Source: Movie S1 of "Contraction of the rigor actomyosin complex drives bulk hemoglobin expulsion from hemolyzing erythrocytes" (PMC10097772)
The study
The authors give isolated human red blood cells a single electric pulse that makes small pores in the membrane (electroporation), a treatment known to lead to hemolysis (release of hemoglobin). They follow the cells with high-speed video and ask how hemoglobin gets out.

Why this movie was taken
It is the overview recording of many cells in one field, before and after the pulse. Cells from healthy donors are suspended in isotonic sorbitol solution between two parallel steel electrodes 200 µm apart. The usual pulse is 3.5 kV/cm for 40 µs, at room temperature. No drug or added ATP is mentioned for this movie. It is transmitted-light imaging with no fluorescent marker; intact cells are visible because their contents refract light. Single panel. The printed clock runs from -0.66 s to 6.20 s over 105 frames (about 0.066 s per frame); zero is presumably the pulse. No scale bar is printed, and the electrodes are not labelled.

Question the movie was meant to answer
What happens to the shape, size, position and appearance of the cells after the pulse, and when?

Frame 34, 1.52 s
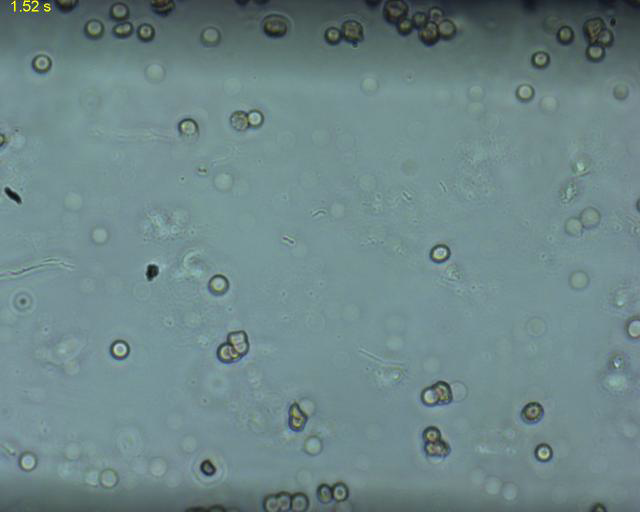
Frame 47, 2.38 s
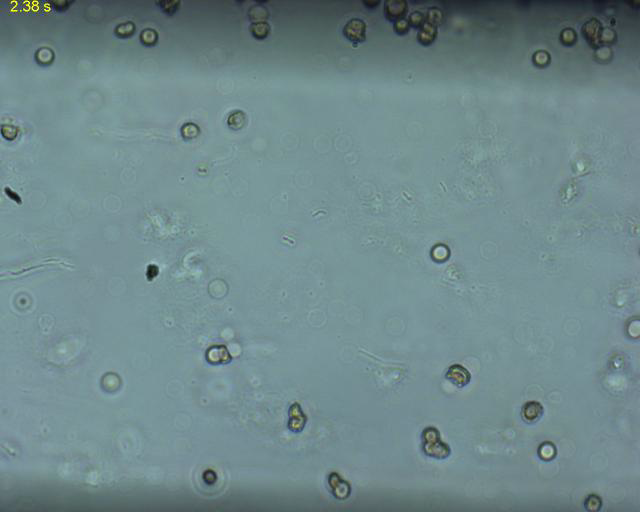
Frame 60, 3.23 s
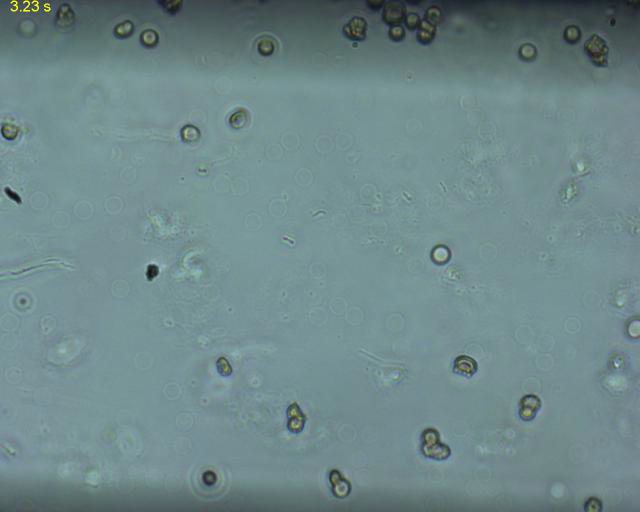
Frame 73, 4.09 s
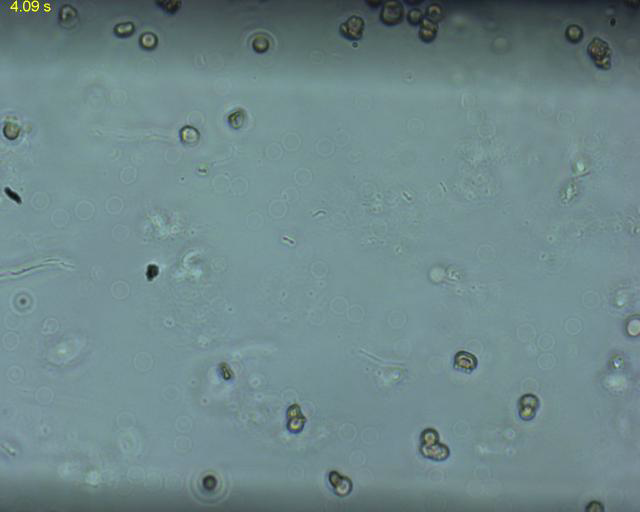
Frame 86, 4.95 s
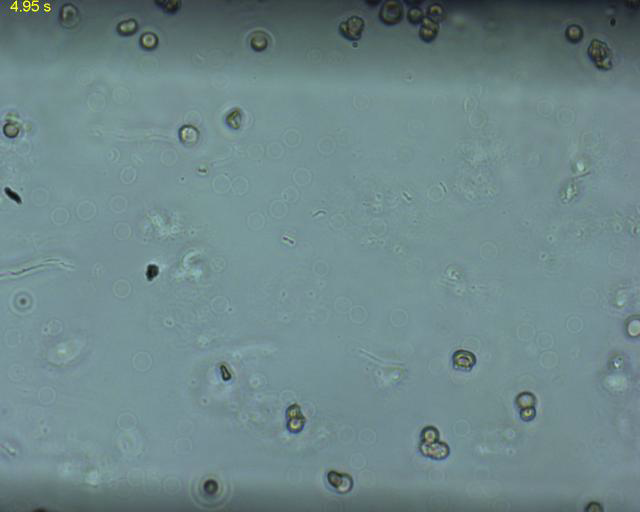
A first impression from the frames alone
Runs look too long for simple recoil from expelled cell contents. Seen: paling cells travel about one to two diameters, starting while most contrast remains, and some keep moving after most contrast is gone. Intact neighbours stay nearly still. Known physics: inertia is negligible at this scale, so jet momentum gives almost no thrust. For a force-free sphere of radius R expelling fluid through one small patch, the Stokes-flow reciprocal theorem gives a displacement of about expelled volume divided by surface area. Expelling one whole cell volume therefore moves the cell about R/3, or one sixth of a diameter. Tension alone should expel much less, because the membrane stretches only a few percent before rupture. The observed runs are thus several to about ten times too long. This weakens the plain recoil reading in my summary. Guesses for the missing drive: water continually drawn in across the membrane and flushed out of the hole, self-diffusiophoresis in the cell's own hemoglobin or salt gradient (plausible in low-salt sorbitol), or local convection from a dense plume.

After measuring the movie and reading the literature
Bursting red cells outrun simple recoil
When electrically punctured red blood cells burst they glide away, and 88 of 96 tracked cells went farther than squirting out a whole cell's contents should push an unconfined sphere in so viscous a setting, so simple recoil looks insufficient, although what drives them was not tested.

What is untested comes first: no tracers, salt series, wall-distance measurement or proof that drug-treated cells were free exists here. The run lengths are seen; the cause is not.

Electroporated red cells swell to spheres, then pale and run. The cell near the lower electrode is still at frame 52, moves 27 px in five frames at nearly full contrast, and reaches 54 px by frame 62. The mid-gap cell runs 21 px and the upper one about 35 px. Of 96 fading cells, 88 exceed 3.8 px, the recoil limit for expelling a whole cell volume, after neighbours' motion is removed; 71 exceed twice that. The median, 12.7 px, is about three times the limit and half a diameter, less than the first reader's "one to two diameters". Bright cells are not motionless either: median 3.6 px per ten frames. The camera is steady, and near the lower runner one ghost ring moved sideways and one neighbour moved the opposite way.

In viscous flow, a sphere squirting fluid from one spot moves by expelled volume over area, which for a shrinking sphere equals its loss of radius. The paper's radii, 3.39 to 2.61 um, allow 0.8 um; it reports about 15 um. Four of its five conditions exceed the limit. The fifth, 250 uM ATP, shows no motion. In movie S3, one measured cell runs 13.8 um while its radius drops about 0.3 um.

The paper instead balances inertial thrust against drag with frictionless flow through a 3-nm hole. Its supplement reports that viscous hole flow cuts speed by three to four orders. At a Reynolds number near 0.02 (my arithmetic), frictionless flow is not credible. The paper already rejects plain membrane tension, so the finding is partly in print; the volume-over-area argument is not in what I read. Fig. 1, Fig. 6 and the last supplement pages were not opened.

Osmotic pumping looks about fifty-fold too weak from the paper's fitted permeability. Glass-amplified recoil and a hemoglobin-counterion gradient remain possible. Polymer gradients push particles toward lower concentration, but far more slowly.

ATP counts against gradients: in S4, 9 of 10 lysing ATP cells moved 1.3 px or less. Yet 9 of 9 ATP cells show no growing jiggle before the pulse, against 1 of 7 blebbistatin cells, so they look stuck. All nine lysing blebbistatin cells moved 3-20 px, above the limit, though these windows include drift.

The challenge to unbounded recoil is good; the replacement is a guess.

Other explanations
1. The paper's inertial, frictionless Hb jet powered by rigor actomyosin (about 5%). For: trailing jet; drugs reduce motion. Against: low Re; own viscous version abolishes motion; fitted velocity ends near 0.5-0.6 s while cells still move at 0.8 s. Myosin may still set pressure, hole or release rate.

2. Recoil amplified by nearby glass (about 25%). For: cells lie near the slide. Against: needs the hole in the gap, whereas pores form at the electrode-facing pole and S3's jet lies in the focal plane. Untested.

3. Osmotic pumping (about 7%). From the paper's Lp and colloid maximum inflow is about 85 fL/s, giving about 0.6 um/s against about 33. The contrast test is weak: run per e-fold of contrast has median 6.5 px, but the lower quartile, 3.2 px, is at or below R/3, and contrast is nonlinear in Hb.

4. Self-diffusiophoresis in released Hb and counterions (about 28%). Steric exclusion has the right direction but my estimate is only about 2 um/s, too slow. A K+/Hb junction field in about 1 mM salt might give 15-60 um/s; order-of-magnitude guess, untested. Against: cited runs in other hemolysis work, probably in saltier media; no motion with 250 uM ATP although Hb leaves.

5. Background flow, drift or plume (about 4%). Against: checks. For: pooled directions are biased, and bright cells move a median 3.6 px per 10 frames.

6. Optical centroid shift on paling (about 1%): visible in raw frames.

About 30% unassigned.

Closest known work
Nearest: PMC10097772 (source; opened). Same runs, measured faster and with scale; it rejects passive membrane tension and itself shows viscous hole flow cannot drive the motion. Left as new: applying the viscous volume-over-area limit to the runs (88 of 96 cells in S1, 1 of 1 in S3, four of five conditions in Fig. 4), and the sign that ATP cells in S4 may be stuck.

Known only through its citations, not opened: Marsden 1981, Zade-Oppen 1998, Baumann 1999 (jets or moving lysing cells); Brochard-Wyart 2000 (leaking vesicles, no detectable displacement).

PMC11194826 (opened in passages): polystyrene particles move toward LOWER concentration of non-adsorbing polymer, polyelectrolyte or silica. Same sign as the gradient rival. Differs: imposed gradients, no cells; quoted speeds with 10 mM salt about 0.1 um/s, far slower than these runs.

PMC9661530, PMC11987960, PMC4197780: title and opening only, not opened.

Four searches found no paper challenging jet recoil in lysing red cells. This is a thin search of open papers only.

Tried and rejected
Camera drift: rejected. Shared cell drift: removal changes the median by 0.1 px. Background current: not supported near the named cells, one ghost ring only. The bright-disc tracker failed on the upper cell, so a check is used there. Contrast-per-distance test of osmotic flushing: inconclusive. S4 jitter script crashed; in the rerun post-pulse ATP tracks were lost and discarded. S4 blebbistatin run windows include later drift, and the two non-lysing objects there moved 7.5 and 13.8 px over the whole movie, so those run lengths are upper values. S1 has no scale bar, so results are in pixels and diameters. Not run for lack of calls: automated tracking of S2, Fig. 1 and the S figures as images.

